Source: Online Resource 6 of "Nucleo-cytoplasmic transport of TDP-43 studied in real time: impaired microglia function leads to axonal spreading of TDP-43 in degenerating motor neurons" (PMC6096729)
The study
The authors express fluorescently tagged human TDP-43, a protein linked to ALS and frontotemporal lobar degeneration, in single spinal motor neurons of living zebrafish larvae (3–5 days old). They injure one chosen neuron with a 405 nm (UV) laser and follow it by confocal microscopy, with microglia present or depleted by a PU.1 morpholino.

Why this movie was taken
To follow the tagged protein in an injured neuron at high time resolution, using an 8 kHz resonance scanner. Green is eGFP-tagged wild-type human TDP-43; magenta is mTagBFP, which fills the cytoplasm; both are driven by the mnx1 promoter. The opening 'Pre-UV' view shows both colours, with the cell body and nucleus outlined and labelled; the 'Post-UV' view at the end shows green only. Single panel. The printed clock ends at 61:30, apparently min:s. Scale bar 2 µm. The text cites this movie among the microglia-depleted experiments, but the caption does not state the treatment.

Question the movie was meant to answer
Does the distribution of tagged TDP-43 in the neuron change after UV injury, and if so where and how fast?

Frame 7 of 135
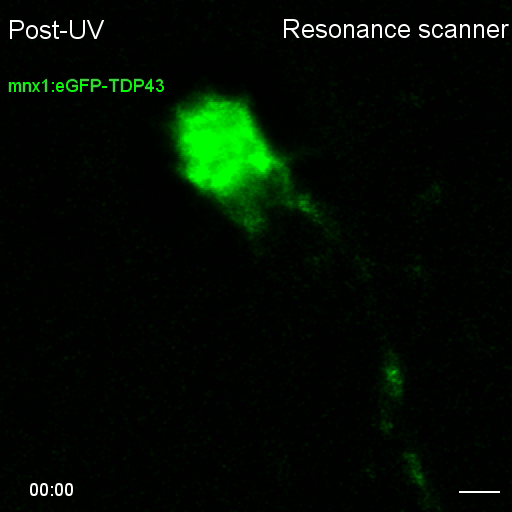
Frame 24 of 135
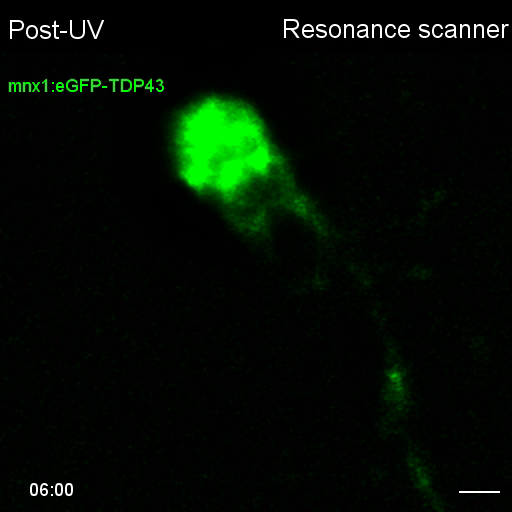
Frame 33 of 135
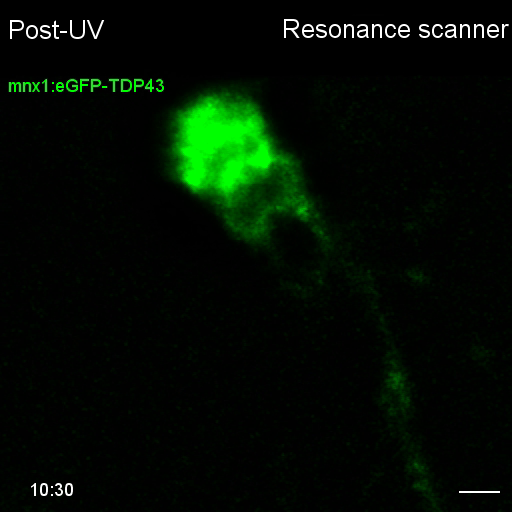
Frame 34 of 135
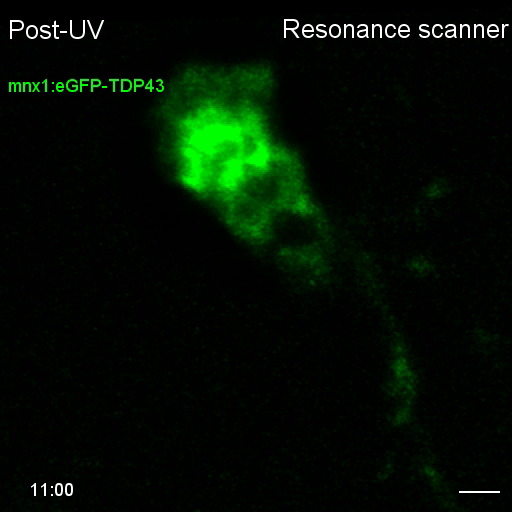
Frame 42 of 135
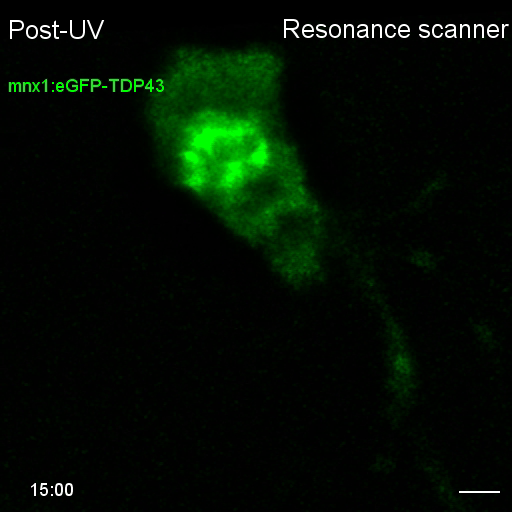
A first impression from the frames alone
Nuclear TDP-43 holds for about 7 min of recording, then moves into the soma over about 10 min. Seen: the nucleus stays dominant until about 7:00. The axonal-side cytoplasm then brightens gradually to 10:30. From 11:00 to about 16:30 the nuclear pool thins to a ring while the TDP-43-filled soma enlarges. The decline continues with the view unchanged after the repositioning at frame 34. Established: TDP-43 can exit nuclei passively and depends on import to stay nuclear. Inference: the latency suggests a progressive failure (import, pore selectivity, energy or calcium control) rather than instant rupture by the laser. The true delay after UV is unknown because clock zero is not tied to the pulse.

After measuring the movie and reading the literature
Delayed leak of nuclear TDP-43 after injury
In one laser-injured fish motor neuron, fluorescent TDP-43 outside the nucleus stays nearly flat for about 7 minutes of recording and then rises as the cell swells and the nucleus fades, but part of the apparent shift is a re-aiming of the microscope at 11:00, and the recording starts an unknown time after the injury.

TDP-43 stays nuclear because import outpaces passive loss. The first reader proposed that in this injured neuron the nuclear pool holds for 7 min, then empties over about 10 min, implying progressive failure rather than laser rupture.

What fails first. No file here can test mechanism: there is no inert cargo, lamin, calcium or ATP signal and no whole volume. 'Holds' is not measurable, since about half the nuclear pixels are clipped and the lower quartile falls from about 3 min. Frame 34 is a field and probably focus change: nucleus, soma, cap, tip and axon step within 30 s and the non-nuclear sum jumps 424 to 705. After 14:30 nucleus and soma dim together, so late thinning is not shown transfer. Axon beads soften from about 120 to 72 between 6:00 and 10:30, so mild defocus near the onset is possible.

What survives, in 1 of 1 neuron. Green outside the nucleus rises only slightly, then breaks upward at 6.75 min (6.5-7.0), at nearly the same time on the axon side and dorsal rim. Background and total axon signal are steady and field drift has no jump. In the fixed view 11:00-14:30 the nucleus loses 206 units and the soma gains 211, total unchanged.

Other movies. Delay then release occurs in 2 of 2 other injured movies that could be measured: MOESM5 is flat to 56 min and fills over 64-88 min; MOESM4 begins at about 101-114 min. Two more are saturated. The uninjured resonance scan (MOESM1) shows no such rise over 150 min, despite gradual dimming, and only a small creep later. Delays differ greatly, and clock zero here follows the injury by an unknown time: axonal green is already strong at 00:00, with a scaling and plane caveat. Seven minutes is not a biological constant.

The best explanation is delayed loss of nuclear retention with swelling in a dying cell (about 70%). Delay argues against complete rupture at the pulse, but import failure, pore leak and later rupture stay open. Passive egress is established (PMC5935693); in fly neurons calcium promotes import (PMC7748415), so calcium overload is not a default cause.

The paper reports the redistribution during expansion, cites this movie for it, attributes it to diffusion after swelling, and shows delayed release in Figs 4, 5 and 7. Added here are an onset time, a short mass balance and the frame 34 warning: a modest quantification of a reported result.

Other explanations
1. Focus drift or refocus: about 15% as the sole cause of the 7:00-10:30 rise; the main cause of the step at 11:00. For: simultaneous step, axon beads soften 120 to 72, steady field drift. Against: axon total steady, no jump in drift, both sides of the nucleus rise, uninjured resonance scan shows no such rise, release repeats in 2 of 2 other neurons.
2. Swelling brings existing cytoplasmic protein into the section without net exit: about 12%. For: area rises from 7:00, cytoplasmic mean flat after 11:00. Against: nuclear loss equals soma gain 11:00-14:30.
3. Bleaching: under 3% as main cause; total is conserved 11:00-14:30 and flat 17:00-20:30.
4. Sudden envelope rupture at about 7 min: a version of the best explanation, not excluded. The nucleus staying brightest for the hour is weak evidence against it, since protein may be bound.
5. Full rupture by the laser at the pulse: unlikely; most protein is nuclear at 00:00 here and to 56 min in MOESM5.

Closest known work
PMC6096729 (source, opened) is the nearest: same event, cell type, injury and this very movie. What is left as new is only an onset time in the recording, a short mass balance and the warning about frame 34.
PMC5935693 (opened, passages): TDP-43 leaves nuclei largely by passive diffusion, independent of XPO1, and needs active import; same route proposed, but cultured cells, no injury, no such time course.
PMC7748415 (opened, passages): in fly neurons cytosolic calcium promotes nuclear import of TDP-43 via Calpain-A/Importin alpha3; opposite direction to a simple calcium-expels-TDP-43 reading.
PMC5935713 (abstract only): egress independent of Exportin-1. PMC7035286 (abstract only): light-driven opTDP-43 mislocalisation in zebrafish motor neurons; a different tool, no injury.

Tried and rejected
Otsu nuclear segmentation failed after frame 73 as nucleus and soma merged; fixed masks limited to frames 13-53 were used. The dorsal soma lies close to the registered field edge by frame 33 (row 75), so soma size before and after 34 was not compared. Nuclear decline after 14:30 rejected as transfer because the whole section dims. Nuclear 'hold' rejected because of clipping. Pre-UV fold changes rejected because display scale differs. MOESM4 before frame 28 not compared with later frames (display change). MOESM7 and MOESM9 rejected for timing (saturated). Axonal entry earlier than the paper's scheme was dropped as a novelty after Fig. 7 was opened. Searches for delayed nuclear barrier failure in injured neurons gave no closer match; not proof of absence.

